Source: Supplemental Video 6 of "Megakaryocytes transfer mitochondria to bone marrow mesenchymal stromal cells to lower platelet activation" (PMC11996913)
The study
The authors co-culture megakaryocytes (MKs, the cells that make platelets) with mesenchymal stromal cells (MSCs), ask whether mitochondria move between them, and test how conditions of sickle cell disease, such as free heme, bear on this and on platelets.

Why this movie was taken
It is the heme condition in a set of human co-cultures; others use untreated healthy, sickle cell patient or Gap19-treated MSCs. Human cord blood-derived MKs were pre-labelled with the mitochondrial dye Mito Live Orange, then added to unlabelled healthy-donor bone marrow MSCs pre-treated with 20 µM hemin for 8 hours. Magenta is presumably this dye; the frames carry no colour key. Single panel, live confocal imaging (63x objective, deconvolved), one frame every 30 s, 251 frames; printed clock 00:00:00 to 02:05:00. Scale bar 10 µm. Identification follows the file caption; the sickle cell patient movie has the same frame count and interval, so a mix-up cannot be excluded from the frames.

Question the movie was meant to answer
Where is the MK-derived mitochondrial label over time when MKs are cultured with hemin-treated MSCs, and does any of it appear in the MSCs?

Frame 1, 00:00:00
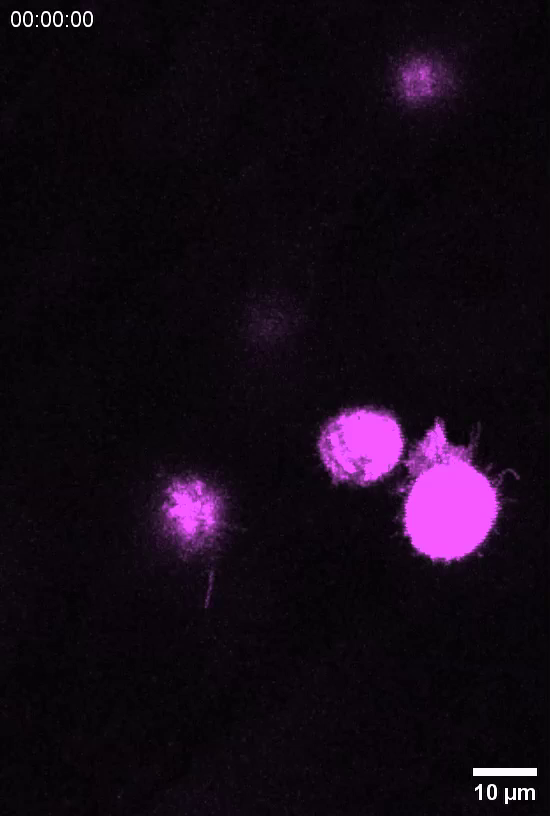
Megakaryocytes normally mature in the marrow in contact with stromal cells, building up membrane, granules and mitochondria that they later package into platelets. Here cord blood-derived megakaryocytes carry Mito Live Orange and sit with unlabelled MSCs, by the caption pre-exposed to hemin, a stand-in for the free heme released by haemolysis in sickle cell disease. That condition is not certain, because the study's Gap19 file shows these same cells. Heme is known from other work to be oxidative, so a stressed stroma might alter mitochondrial exchange. Because only megakaryocytes were loaded, label appearing in a spread, stromal-shaped cell would suggest transfer, though leaked dye could mimic it.

At the start, the label is confined to compact, rounded cells, presumably megakaryocytes. The two brightest are about 13 and 15 µm across by the printed bar (about a sixth less by the other file's bar), modest in size, as is usual for cord blood-derived megakaryocytes. The larger is too saturated to resolve mitochondria, but it bears a labelled, pointed protrusion toward its neighbour and several fine, hair-like processes. These are probably membrane extensions or retraction fibres; they are too thin to call proplatelets, and their signal may be dye in membrane rather than mitochondria. A third cell has a thin strand nearby, while fainter cells probably lie out of focus. No stromal-shaped label is evident yet.

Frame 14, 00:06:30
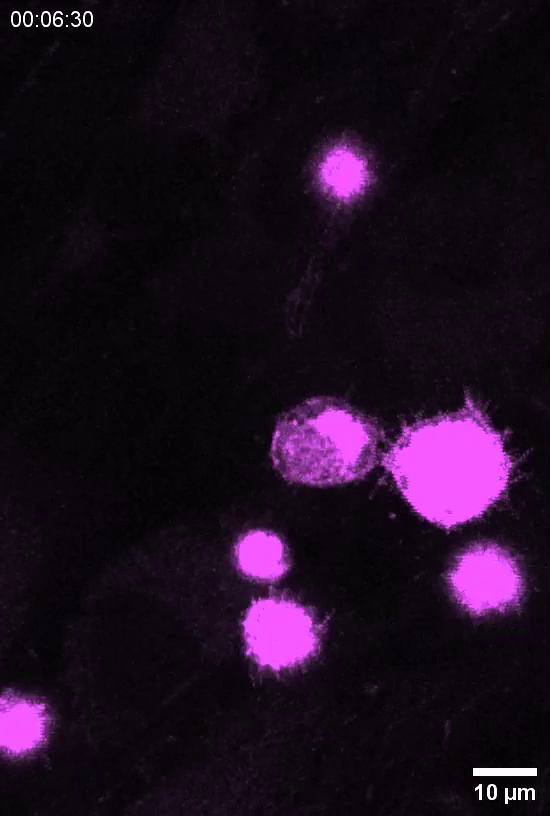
The two paired megakaryocytes appear to be settling and adhering. The larger widens from about 15 to 18-19 µm, draws its pointed protrusion into its body, and extends fine processes all around, some reaching its neighbour. Actin-driven spreading on the stroma would explain this, though sinking further into the focal plane could add to it. As the smaller cell broadens to about 16 µm, its label resolves into a dense mass facing the larger cell and a dimmer, granular remainder. This could be mitochondria gathered beside a displaced nucleus, but that is a guess.

Other megakaryocytes appear, vanish and change position within a minute or two, so they are probably loosely attached and drifting. The upper one moves about 20 µm. From about 3:30 a faint strand emerges behind it, parallel to other faint fibres in the field, so it could be a stromal process or cell edge uncovered by the passing cell as readily as a tether.

The stroma is already beginning to show. Very faint, broad patches of label appear in several places, one around a dark oval at lower left and another near the top, far from any megakaryocyte. They are probably spread MSCs. They remain close to background, and leaked dye, autofluorescence or focus could explain them, so transfer is not shown.

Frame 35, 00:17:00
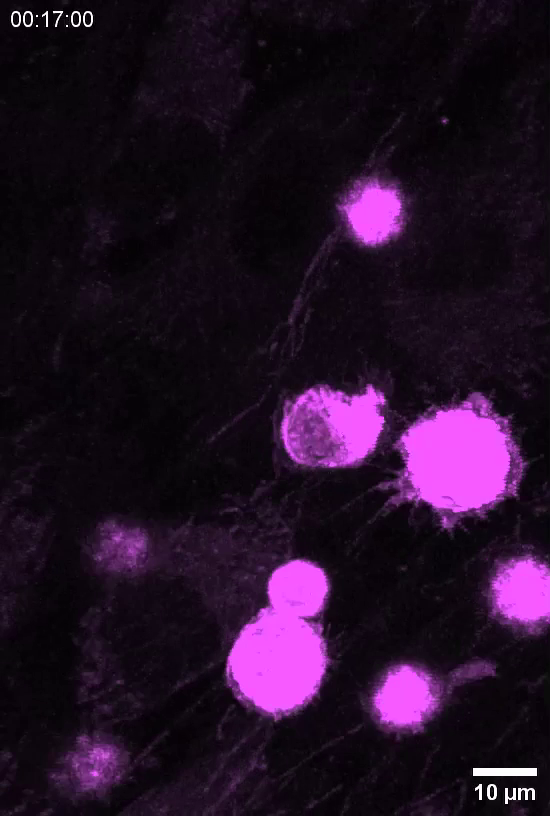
The stroma is filling with faint label, which now outlines broad, spread MSCs around dark, nucleus-like ovals, with reticular patches and long parallel fibres. The rise is gradual, already plain by about 08:30-10:30, and it includes a stromal cell far from any megakaryocyte. That fits leaked dye taken up from the medium, or focus settling toward the stroma, at least as well as mitochondrial transfer. No discrete mitochondria are seen crossing.

The strand beside the upper megakaryocyte now continues past both sides of it, roughly 60 µm in all, so it is more likely a stromal process or cell edge than a tether.

The paired megakaryocytes stay joined until about 13:30, then separate by about 3 µm. The smaller one loses its thin skirt and gains a sharp rim and a bright knob, suggesting contraction. The larger puts out a broad, dim sheet toward the stroma at 16:00; by 17:00 only a fan of fine processes remains there, as expected of a lamella that advances and withdraws. Below them, another megakaryocyte widens from about 12 to 15 µm and touches its small neighbour, probably through spreading or a change in focal level.

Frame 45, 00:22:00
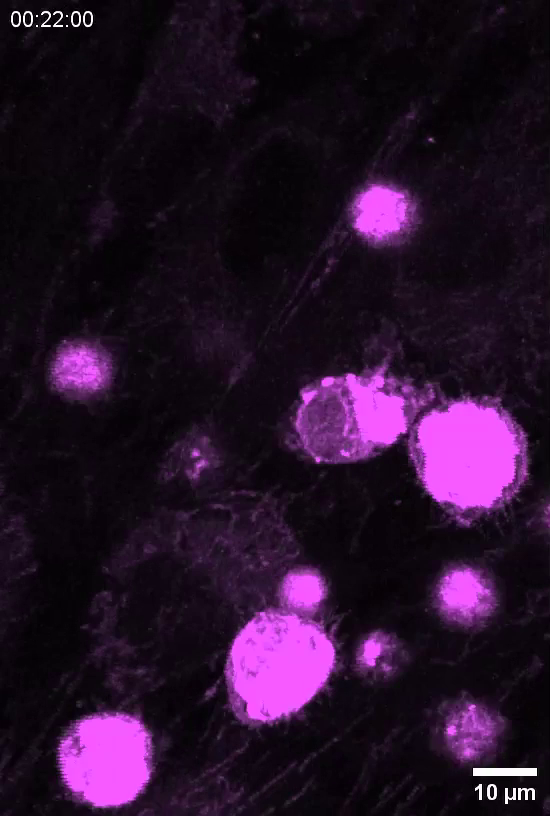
The smaller paired megakaryocyte is actively remodelling its surface. By about 21:00 its smooth, sharp rim has broken into bright knobs, and by 22:00 a granular, blebby fringe spans most of the gap to the larger cell, so their separation was temporary. Cortical contraction and local membrane blebbing would explain this. Without long shafts it is not proplatelet formation, and early injury is possible. Its dim oval is now better outlined beside the dense label, strengthening the displaced-nucleus guess. The larger cell has withdrawn its long processes toward the stroma, leaving a short fringe.

A megakaryocyte at lower left enlarges to about 15 µm and sharpens by 20:30, probably settling into focus, while another travels about 19 µm, consistent with drift.

The stromal reticulum around its nucleus-like void is crisper but not clearly brighter. The punctate body above it is probably a drifting, defocused labelled cell, since similar label shifts by over 10 µm within a minute. Transfer remains unshown.

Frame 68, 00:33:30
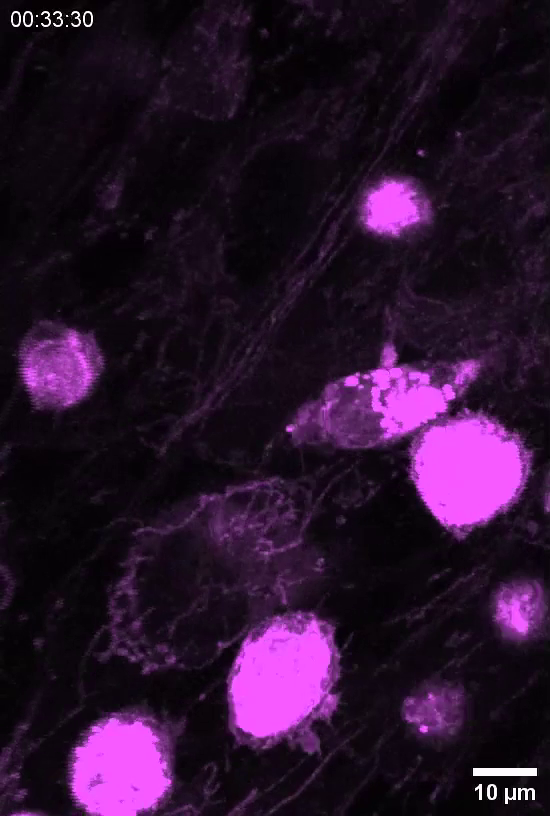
The smaller paired megakaryocyte is now spreading along one axis, stretching from roughly 20 to 30 µm into a spindle with tapered ends and a short bud on its upper edge. Its dense label breaks into round globules about 1-2 µm wide beside the persisting dim oval. They could be swollen or clustered mitochondria, or dye-filled vesicles, so some knobs I called blebs may be internal. Adhesion to the aligned stroma probably guides the stretching; early injury remains possible. The larger partner stays round, pushing out a thin thread at 31:30 that is gone by 33:30.

The MSC's faint reticulum gradually resolves into curved threads around its nucleus-like void, much like a mitochondrial network. Fibres and other stromal areas sharpen and brighten too. Focal settling could contribute, but a real gain of label is likely: in the study's untreated co-culture, side views show the basal stromal layer brightening steadily over an hour or more without shifting depth. Mitochondria-like label is therefore visible in an MSC, but so extensive a network fits leaked dye entering its own mitochondria at least as well as transfer. Small labelled bodies pass and vanish without a visible handover.

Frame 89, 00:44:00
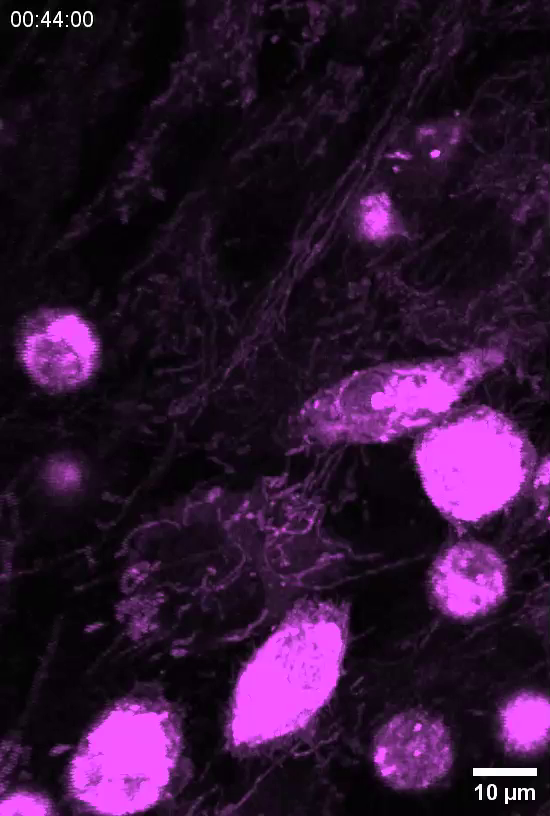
The megakaryocyte beside the MSC network is now polarising, as the smaller paired cell did earlier. It spreads a ragged skirt at its lower end until about 37:00, withdraws most of it by 42:00, and tapers into a spindle nearly 30 µm long, roughly parallel to the stromal fibres. Actin-driven adhesion guided by the stroma probably explains this. In the smaller paired cell, the upper bud grows into a bright finger about 7 µm long by 35:30, then collapses back by 38:00. One large globule is left beside the dim oval, while most others give way to a continuous mass; fusion, dispersal or a focal shift could account for this. So brief and single a finger is more like a protrusion that fails than a proplatelet, and the cell's continued spreading weakens the injury idea.

The MSC's threads rearrange, its left arc collapsing into a cluster while threads cross the former void, so that void is a less certain nucleus than I suggested. Threads also lengthen outward from about 38:00, and by 42:30 a fine line leads on from them toward the larger megakaryocyte's tip. Only afterwards, from 43:00, does a rounded labelled cell settle beside this line and reach that tip, probably by drifting. The MSC extension was therefore there first. Short, mitochondria-like threads also become clearer in stroma far from visible megakaryocytes, favouring leaked dye or focus over local transfer.

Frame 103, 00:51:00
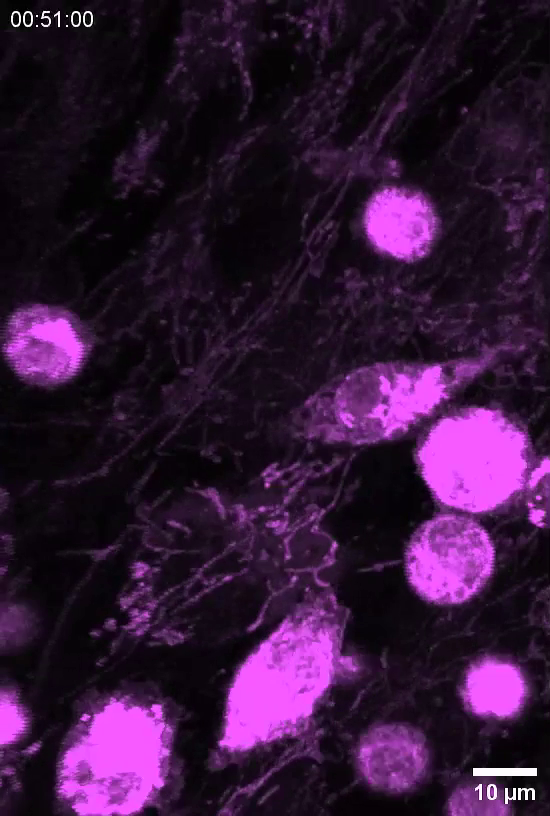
The rounded megakaryocyte below the larger paired cell now appears attached rather than merely drifting past. The larger cell's pointed tip reaches it by a thin link at 44:00; the tip then rounds back, and by 51:00 the two bodies almost touch. Adhesion with cortical retraction would draw them together. The lower cell also widens from about 12 to 14 µm, through spreading or a focal shift.

The MSC pushes a fine labelled thread outward until it meets this megakaryocyte at 47:30. At 48:00 the part nearest the MSC is gone, leaving a rod about 7 µm long with one end at the megakaryocyte's edge. The rod first shortens against that edge and by 51:00 lies mostly free in the gap, on its way back. Because the thread grew from the MSC along a line present before this megakaryocyte settled, the rod is most likely an MSC mitochondrion, cut off by fission inside a thin MSC process. A megakaryocyte filopodium is less likely.

Other MSC threads curl into loops or align across the former void, consistent with cytoskeletal transport of live mitochondria. The neighbouring spindle-shaped megakaryocyte shows a small, two-spotted bud at 50:00, fading by 51:00, perhaps a bleb or passing fragment. Transfer remains unshown.

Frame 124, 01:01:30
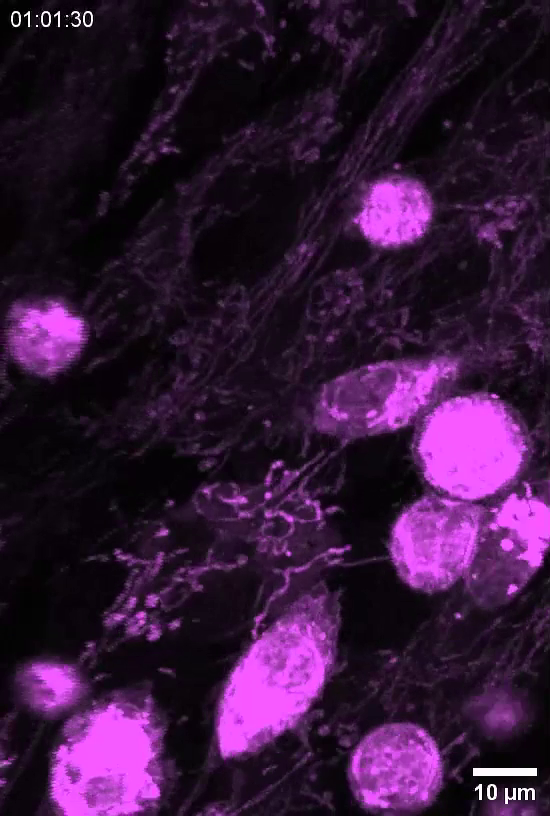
The megakaryocytes are packing into a cluster. A labelled cell arrives from beyond the view and presses against the lower rounded megakaryocyte, whose facing side flattens into a straight contact by 01:01:30. The newcomer resembles the smaller paired cell, with bright globules in a dim body, so this label pattern is not unique to one cell.

The rod beside the lower megakaryocyte moves about 3 µm toward the MSC by 54:30 and merges with its threads, while those threads lengthen toward the megakaryocyte. By 01:01:30 a thin strand again spans the gap. This fits a mitochondrion moving in a repeatedly extended MSC process, and makes a megakaryocyte filopodium less likely. Because the rod was never seen leaving the megakaryocyte, transfer remains unproven.

The smaller paired megakaryocyte shortens its long tail, and its dense label thins into strands around the dim oval, probably mitochondria redistributing around the nucleus, though focus may contribute. The spindle-shaped neighbour keeps its shape; its bud is gone by 54:30. Some MSC threads now end in rounded bodies, possibly fragmentation from hemin or light stress.

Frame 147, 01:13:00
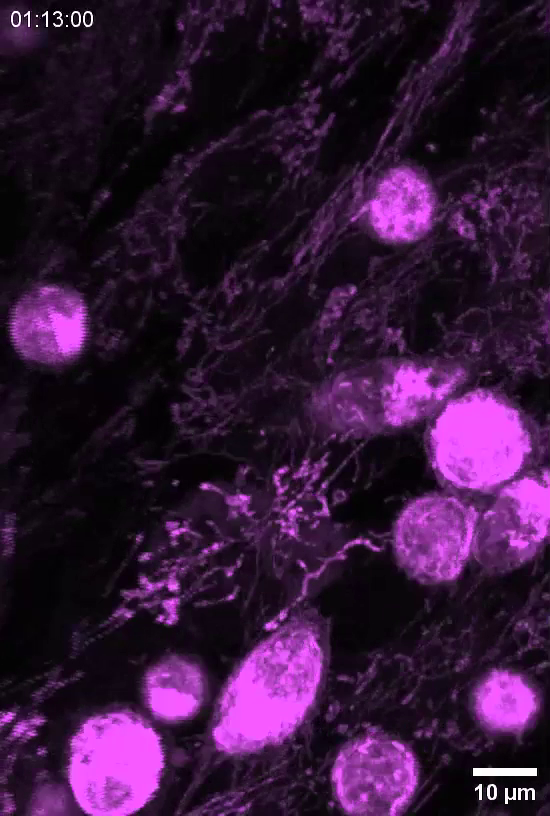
The MSC keeps moving and remodelling mitochondria-like threads between two megakaryocytes. The thread reaching the spindle-shaped megakaryocyte breaks by 01:03:30, leaving a short rod along that cell's flank. By 01:13:00 a wavy thread about 15 µm long again nearly meets the rod, while its other end lies within 2-3 µm of the rounded megakaryocyte after shortening and regrowing. Fission, rejoining and microtubule transport would explain this, though ends slipping out of focus could mimic breaks. No label passes between cells, so contact is not transfer. Elsewhere, rounded bodies coexist with newly extended threads, arguing against wholesale fragmentation.

Several megakaryocytes retract: the spindle-shaped cell loses its ragged tip, shortening from about 32 to 26 µm, and the one at lower left loses its fringe. Cortical contraction probably drives this. A small megakaryocyte travels about 20 µm and stops between them by 01:09:00; its off-centre bright mass then changes sides, suggesting it is rolling rather than firmly attached. The smaller paired cell's label again gathers at one end as its oval fades, perhaps partly through focus.

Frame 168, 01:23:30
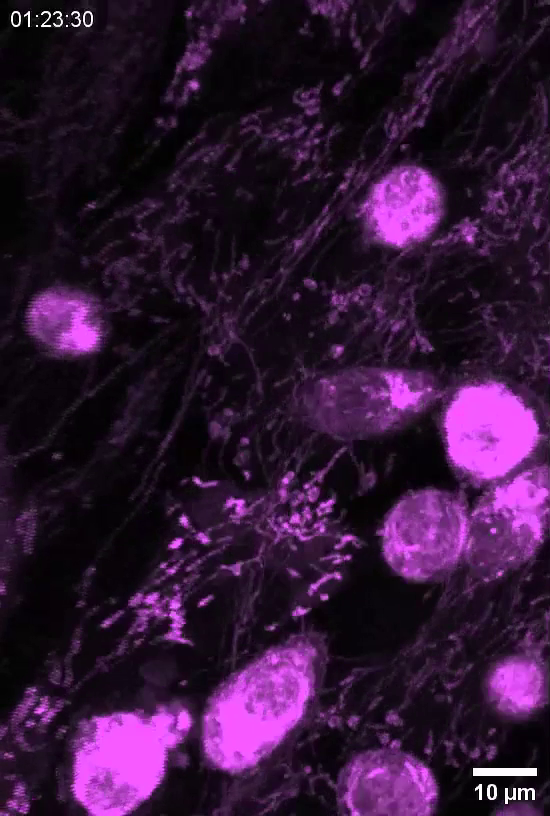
The MSC's long mitochondria-like thread touches the rounded megakaryocyte, then breaks up. It straightens against that cell's edge at 01:15:00, but the bridge is gone by 01:16:00. A short rod then shows at the megakaryocyte's edge from 01:16:30, pulls 2-3 µm away from it by about 01:19:30, and is met by MSC threads by 01:21:00. This is the movie's closest approach to a handover. The rod could have come from the megakaryocyte, but the MSC thread had ended at that very spot a minute or so earlier, so a detached tip being retrieved is at least as likely. By 01:23:30 the MSC holds mostly short rods, and its central threads have become rounded or ring-like bodies. This fits mitochondrial fission with swelling or ring formation; fission is linked to oxidative stress in neurons (PMC5682686), and hemin or light exposure could contribute here, though only a control could separate them. My earlier argument against wholesale fragmentation is now weaker, at least for this cell.

The small megakaryocyte rests against its lower-left neighbour from 01:15:00, about 12 µm wide. At 01:21:30 it suddenly narrows and sprouts a knob; 30 s later only a blur remains, then spheres about 2-3 µm wide beside the neighbour. It either broke up or lifted out of focus leaving fragments. The smaller paired megakaryocyte smooths its outline, keeping its label near its larger partner.

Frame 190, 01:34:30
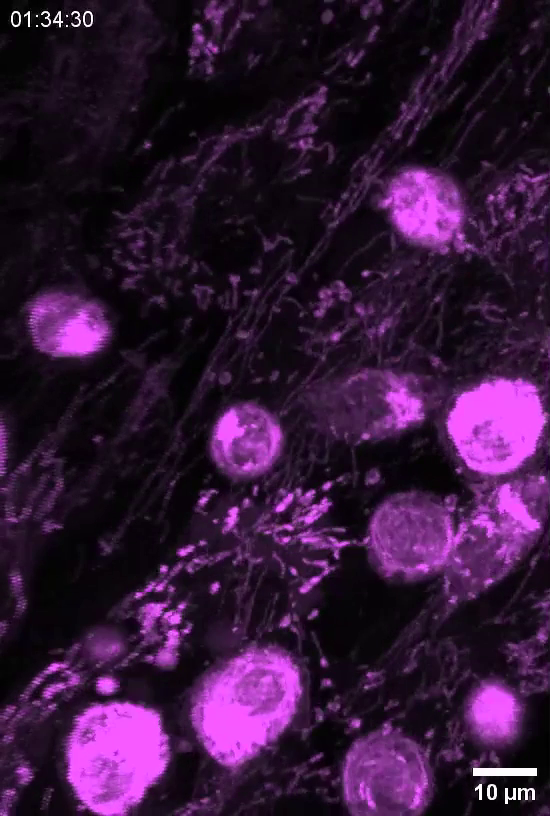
The MSC extends its mitochondria-like thread to the rounded megakaryocyte again: a beaded strand spans the gap by 01:25:30, is thicker and continuous at 01:29:00, falls just short at 01:32:30, and is a fine link by 01:34:30. Its recurrence at the same spot suggests a repeatedly used, perhaps adherent MSC process. No label is seen crossing, so transfer remains unshown. The MSC's ring-like bodies largely give way to elongated rods fanning from its centre, so the fragmentation I linked to hemin or light stress looks at least partly reversible.

The newcomer beside the rounded megakaryocyte elongates along the stromal fibres from about 01:31:00, granules filling its tapering end, probably by guided adhesion. The former spindle-shaped megakaryocyte keeps contracting, to about 20 µm.

The lower-left megakaryocyte loses its lobed fringe, and separate 2-4 µm spheres appear nearby. They could be shed blebs, cell fragments or drifting debris; without visible shafts, proplatelet release is unsupported. Another small megakaryocyte settles above the MSC network by 01:29:00.

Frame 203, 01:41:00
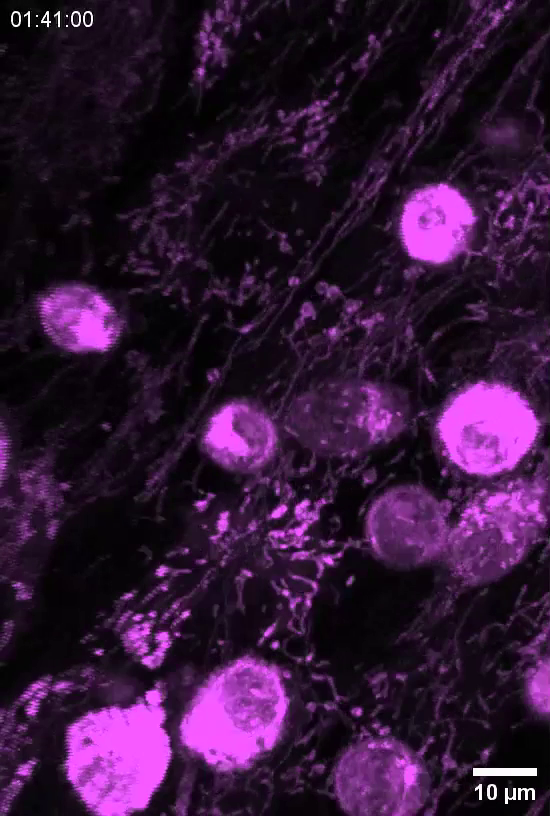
The MSC is rebuilding its mitochondria-like rods into a longer, branched network, strengthening the view that the earlier fragmentation was reversible. The fan of rods loosens from about 01:36:30. By 01:40:00, curved threads follow the cell's edge from the rounded megakaryocyte toward the contracted, former spindle-shaped one. Fusion and transport along microtubules would explain this, although some rods and ring-like bodies remain. The link to the rounded megakaryocyte persists with changing thickness and is faint by 01:41:00. No labelled body is seen passing through it, so transfer remains unshown.

The newcomer's dense label disperses into scattered granules as its tapered end rounds up, so its guided elongation was temporary. The smaller paired cell's bright patch likewise thins into granules; mitochondrial redistribution, partial dye loss or a focal shift could account for this. The upper megakaryocyte becomes smooth and round, suggesting cortical contraction. At 01:40:00, spheres touch the lower-left megakaryocyte, leaving a knob by 01:41:00; this could be blebbing or drifting fragments sticking to it.

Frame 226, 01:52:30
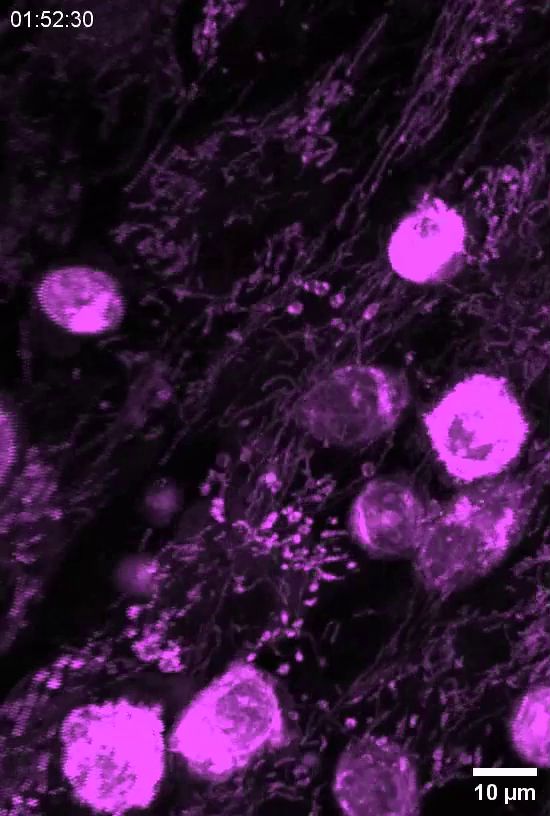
The MSC's mitochondria-like network breaks up again. Its branched, curved threads persist to about 01:45:00, then shorten, and by 01:52:30 mostly separate rods and rounded bodies remain, including along the edge where long threads ran. The rebuilding was therefore temporary, and repeated fission and fusion fits better than lasting recovery; hemin or light stress remains possible. The thread toward the rounded megakaryocyte is present through 01:45:00 but later ends as short rods near its edge, again with no label seen crossing.

The small megakaryocyte above this network becomes ragged by 01:45:00. Thirty seconds later its body is replaced by a bright lump and specks, which separate into blurred bodies by 01:46:00 and are mostly gone by 01:49:00. As with the earlier small cell, sudden break-up fits, perhaps by cell death, but lift-off from the stroma is not excluded; no proplatelet shafts appear.

The smaller paired megakaryocyte's granules regather into a curved band hugging a rounded void from 01:45:00, supporting perinuclear mitochondria and arguing against simple dye loss. The upper megakaryocyte develops a dim patch on one flank and small knobs on the opposite side by 01:52:30, so its label no longer fills it evenly. The rounded megakaryocyte narrows from about 13 to 11 µm, while the former spindle-shaped one extends a point to its lower-left neighbour.

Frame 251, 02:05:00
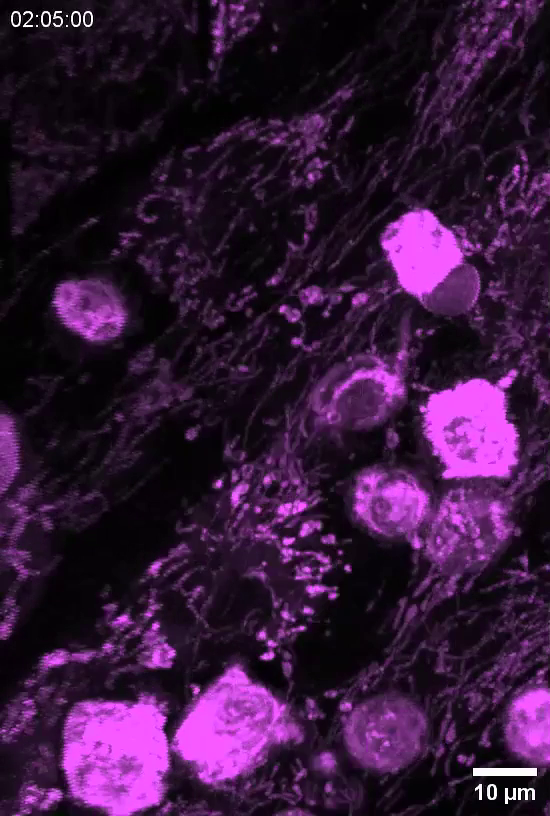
The upper megakaryocyte pushes out a large, smooth dome between 01:59:00 and 02:01:00, after its edge turns lobed. It emerges from the flank that had dimmed around 01:52-01:54 and brightened again by 01:57, so the cell was probably preparing it from within. About 8 µm wide, it lasts to the end with only dim, even label and a sharp border with the bright cell body. This fits a large bleb that excludes mitochondria, perhaps from membrane detaching from a contracting cortex, and possibly injury; a nucleus pushed to the edge or an attached dim cell is an alternative. It is not proplatelet-like. The rounded megakaryocyte shrinks to about 10-11 µm and, from about 01:59:30, shows small, round dark holes in its label, probably vacuoles and perhaps another sign of stress. The larger paired megakaryocyte becomes angular and keeps a small knob, while its smaller partner's label forms a clearer arc around the void, as expected of perinuclear mitochondria.

The MSC again has curved threads around its dark centre, but many short rods persist along its edge, so remodelling continues without clear recovery. Mitochondria-like label is thus widespread in stroma by the end, as it also is in the study's untreated co-culture at about two hours, so this outcome does not depend on hemin. No mitochondrion was seen to leave a megakaryocyte and enter an MSC, and transfer and dye leakage remain unseparated.

